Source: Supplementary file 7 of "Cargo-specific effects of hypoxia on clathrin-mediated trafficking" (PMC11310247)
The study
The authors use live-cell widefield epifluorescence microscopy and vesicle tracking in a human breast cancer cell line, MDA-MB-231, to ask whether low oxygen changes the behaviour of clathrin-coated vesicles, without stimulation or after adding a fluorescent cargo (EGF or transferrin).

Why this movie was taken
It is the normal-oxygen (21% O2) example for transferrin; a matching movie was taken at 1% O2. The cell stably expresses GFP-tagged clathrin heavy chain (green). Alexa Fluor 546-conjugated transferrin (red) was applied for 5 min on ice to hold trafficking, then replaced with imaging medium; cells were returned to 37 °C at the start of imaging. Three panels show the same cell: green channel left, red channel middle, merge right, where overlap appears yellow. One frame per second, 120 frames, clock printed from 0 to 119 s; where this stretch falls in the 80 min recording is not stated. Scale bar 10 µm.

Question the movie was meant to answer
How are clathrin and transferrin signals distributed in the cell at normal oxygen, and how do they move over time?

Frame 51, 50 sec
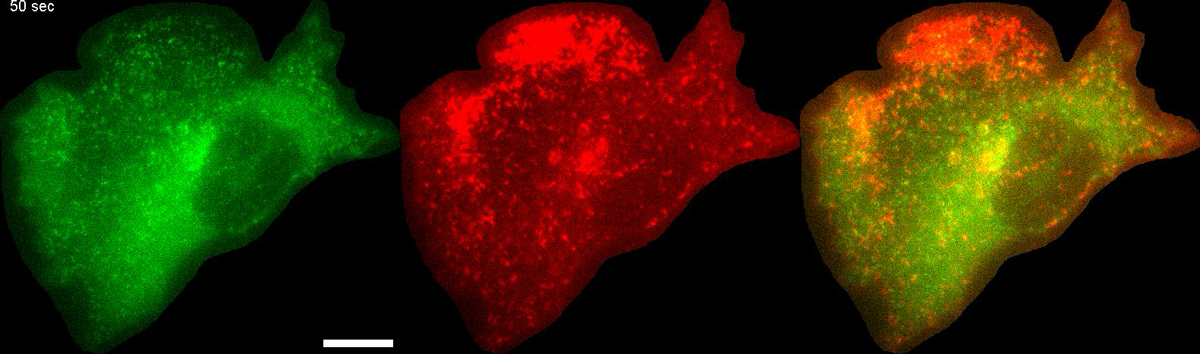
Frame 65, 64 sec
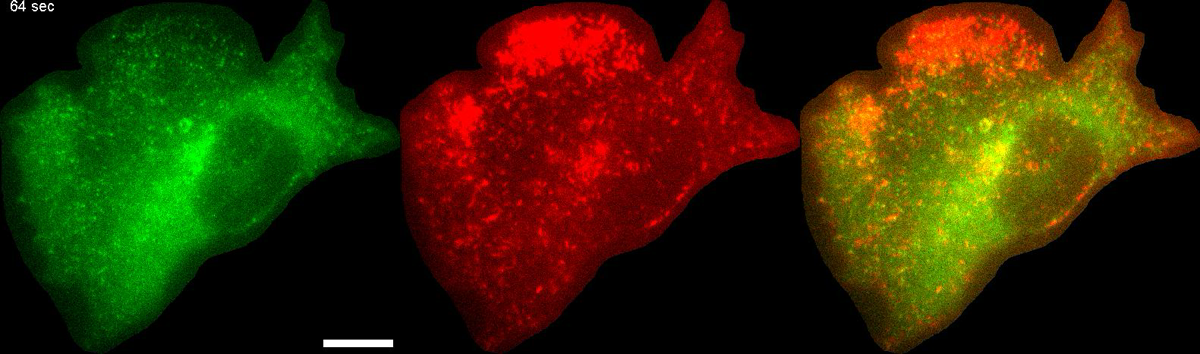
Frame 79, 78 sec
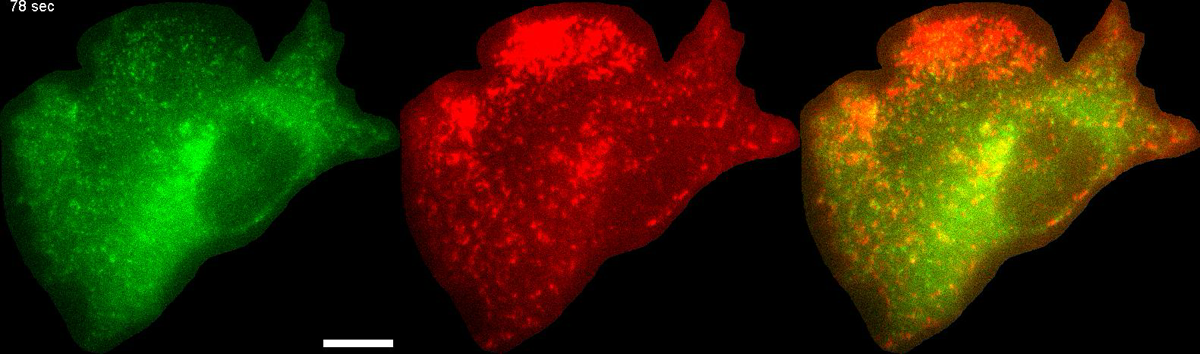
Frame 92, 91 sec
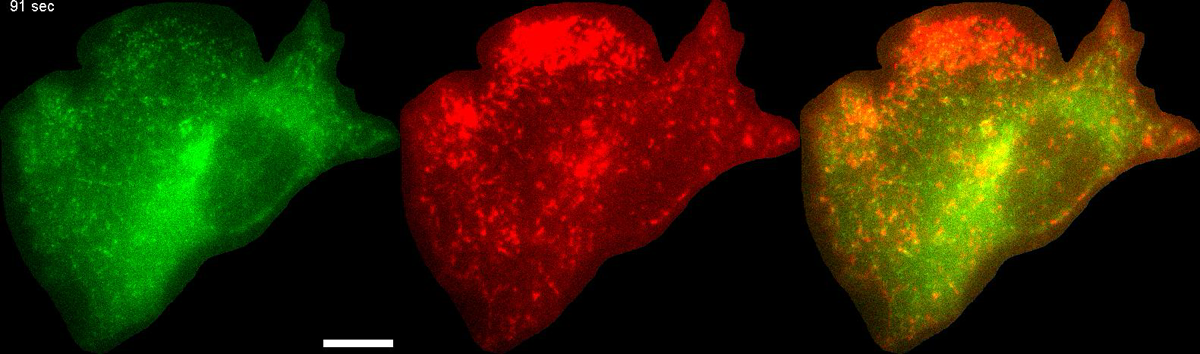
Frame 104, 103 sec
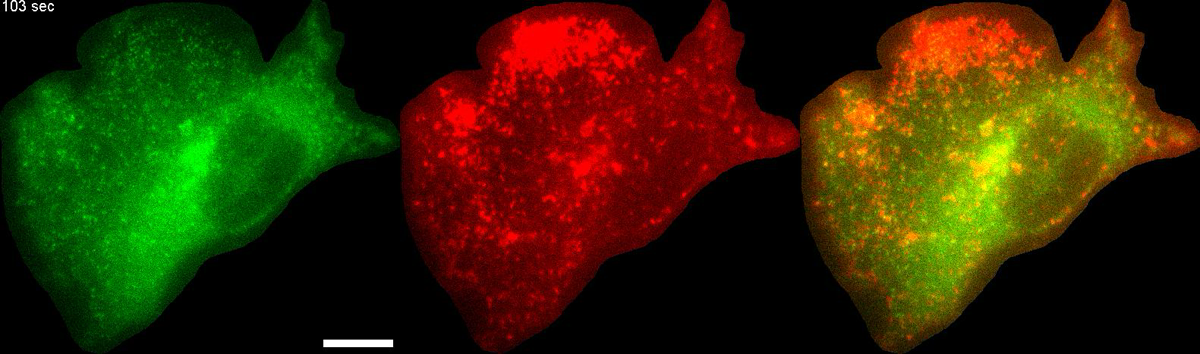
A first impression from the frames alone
A transient clathrin patch appears where the transferrin satellite group gathers. Seen: in the clathrin close-ups a small bright group of puncta stands out near the edge cluster at about frames 69-72, is most conspicuous around frame 75, remains through 79-82 and is weaker by 86-89. The notes record a transferrin satellite group gathering in this region by 71-73 s and loosening at 97-99 s, but do not mention clathrin there. Inference: clathrin may be recruited to clustered early endosomes, or a local group of pits may deliver cargo to them. If clathrin really fades before the endosomes scatter, the order would be informative.

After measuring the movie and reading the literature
Brief clathrin crowding inside a transferrin cluster
In one cell, a patch of the coat protein clathrin about two micrometres wide brightened for some 20 seconds at the inner margin of a standing cluster of transferrin-filled spots, and not at the smaller nearby group suspected of attracting it.

What could not be shown comes first. Whether clathrin fades before transferrin cannot be tested here: 58-77% of the patch's red pixels are at the display limit through frames 51-80, and my delay measure misread an injected control. Whether the clathrin is on endosomes or at the surface needs AP-1, Hrs or AP-2 markers and depth information. A test of clathrin-transferrin alignment gave the patch an ordinary value, at the 64th percentile of 286 sites, and a higher value after the patch had faded.

What is seen is one event in one cell. Background-corrected clathrin in a 2.3 um disc climbs from almost nothing to a peak at about frame 74, is above half height at frames 66-85, and falls to a lower plateau by frame 90. Several puncta contribute, with a smaller diffuse rise. Drift, repeated frames, loss of sharpness and bleed-through do not account for it.

The place needs correcting. The patch lies at the inner margin of the main transferrin cluster. The satellite group that gathers at 71-80 s is some 45 pixels (6-7 um) away, and clathrin there stays level while transferrin rises. The proposed link to the satellite is therefore not supported.

The patch is the largest mid-movie clathrin rise in absolute terms but third relative to local brightness, among 13 sites above 0.2; equal or larger relative rises occur in 3 of 3 other movies. When small tiles were shifted independently in time, no shuffle matched it at its own position, but the strongest site anywhere in the cell often did for larger tiles. Chance crowding is thus not excluded. Three of the cell's seven strongest mid-movie rises lie around this cluster, a hint that the area is favoured, but it was chosen after seeing the patch.

The best-supported reading is a passing crowd of clathrin-coated structures in a busy part of the cell periphery. Coats on transferrin endosomes, a group of surface pits, or a small change in cell height all remain possible. The adjacent lobe dims over the same period.

The paper reports only per-cell track averages; all five figures were viewed and none shows this. Coat puncta on peripheral transferrin compartments are already described, and motile clathrin on endosomes is long recognised. What remains new is a single local grouping of unknown cause, an ordinary kind of event.

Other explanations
1. Clathrin coats on the transferrin early/recycling endosomes of the main cluster, about 15%. For: clathrin and transferrin align at zero shift; most shifted controls are near or below zero, although one gives 0.25 and another 0.15; local signals co-vary at about 0.5 in both transferrin cells versus 0.2-0.3 in EGF cells; larger rises where transferrin is bright in this cell (partial rank 0.49). Against: alignment is ordinary for the cell and is higher AFTER the patch (0.44 at frames 101-115) than during it (0.35); the brightness relation is weak in the other three cells (0.22-0.24), with no excess in their brightest cargo areas.
2. A local group of surface pits, about 12%. Fits the duration (established knowledge); cannot be tested without AP-2 or TIRF.
3. Change in cell height or movement into focus, about 13%. For: diffuse signal in the patch rises about 20 levels and falls again; diffuse green in the adjacent lobe falls 122 to 106; total green in a 55-px box does not rise. Against: bright puncta rise more than the diffuse signal, and a distant control region also dims.
4. Recruitment by gathering of the satellite group, about 5%: wrong place, flat clathrin there.
Order of fading: not testable. Patch red is 58-77% saturated at frames 51-80, the merge also saturates. Apparent half-rise/half-fall are frames 50/79 for transferrin and 62/86 for clathrin, opposite to 'clathrin fades first'. An injected 8 s delay was read as 3 s, so I claim no delay.

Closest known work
Nearest: PMC10996651 (passages opened). HeLa live imaging: many or most peripheral AP-1 puncta sit on transferrin-containing spots and tubules; isolated AP-1 vesicles are nearly all clathrin-positive. Same: coat puncta at peripheral transferrin compartments. Different: adaptor marker, no 20 s group described in the passages read.
PMC11567898 (passages opened): peripheral ARF1 compartments carry clathrin and adaptors, contain transferrin 5 min after uptake, shed ARF1 and mature. Different: single compartments.
PMC2731173 (passages opened): pits versus plaques, and motile clathrin clusters attributed to endosomes. Different: surface coats.
PMC9337851 and PMC2533098: found in searches, not opened.
Left as new: only this one 20 s local grouping, whose membrane is unknown.

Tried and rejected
Clathrin at the satellite: flat, link rejected. Merge panel to escape red saturation: also saturated; only 32 of 437 nearby pixels never saturate, and the injected-delay control failed. Patch alignment as evidence for endosomal coats: ordinary, 64th percentile, and higher later. Chance-crowding shuffle: excluded at the patch's own location but not cell-wide. Pixel-scaled comparison of movies replaced by a micrometre-scaled one. Drift, repeats, sharpness and bleed-through do not explain the patch.

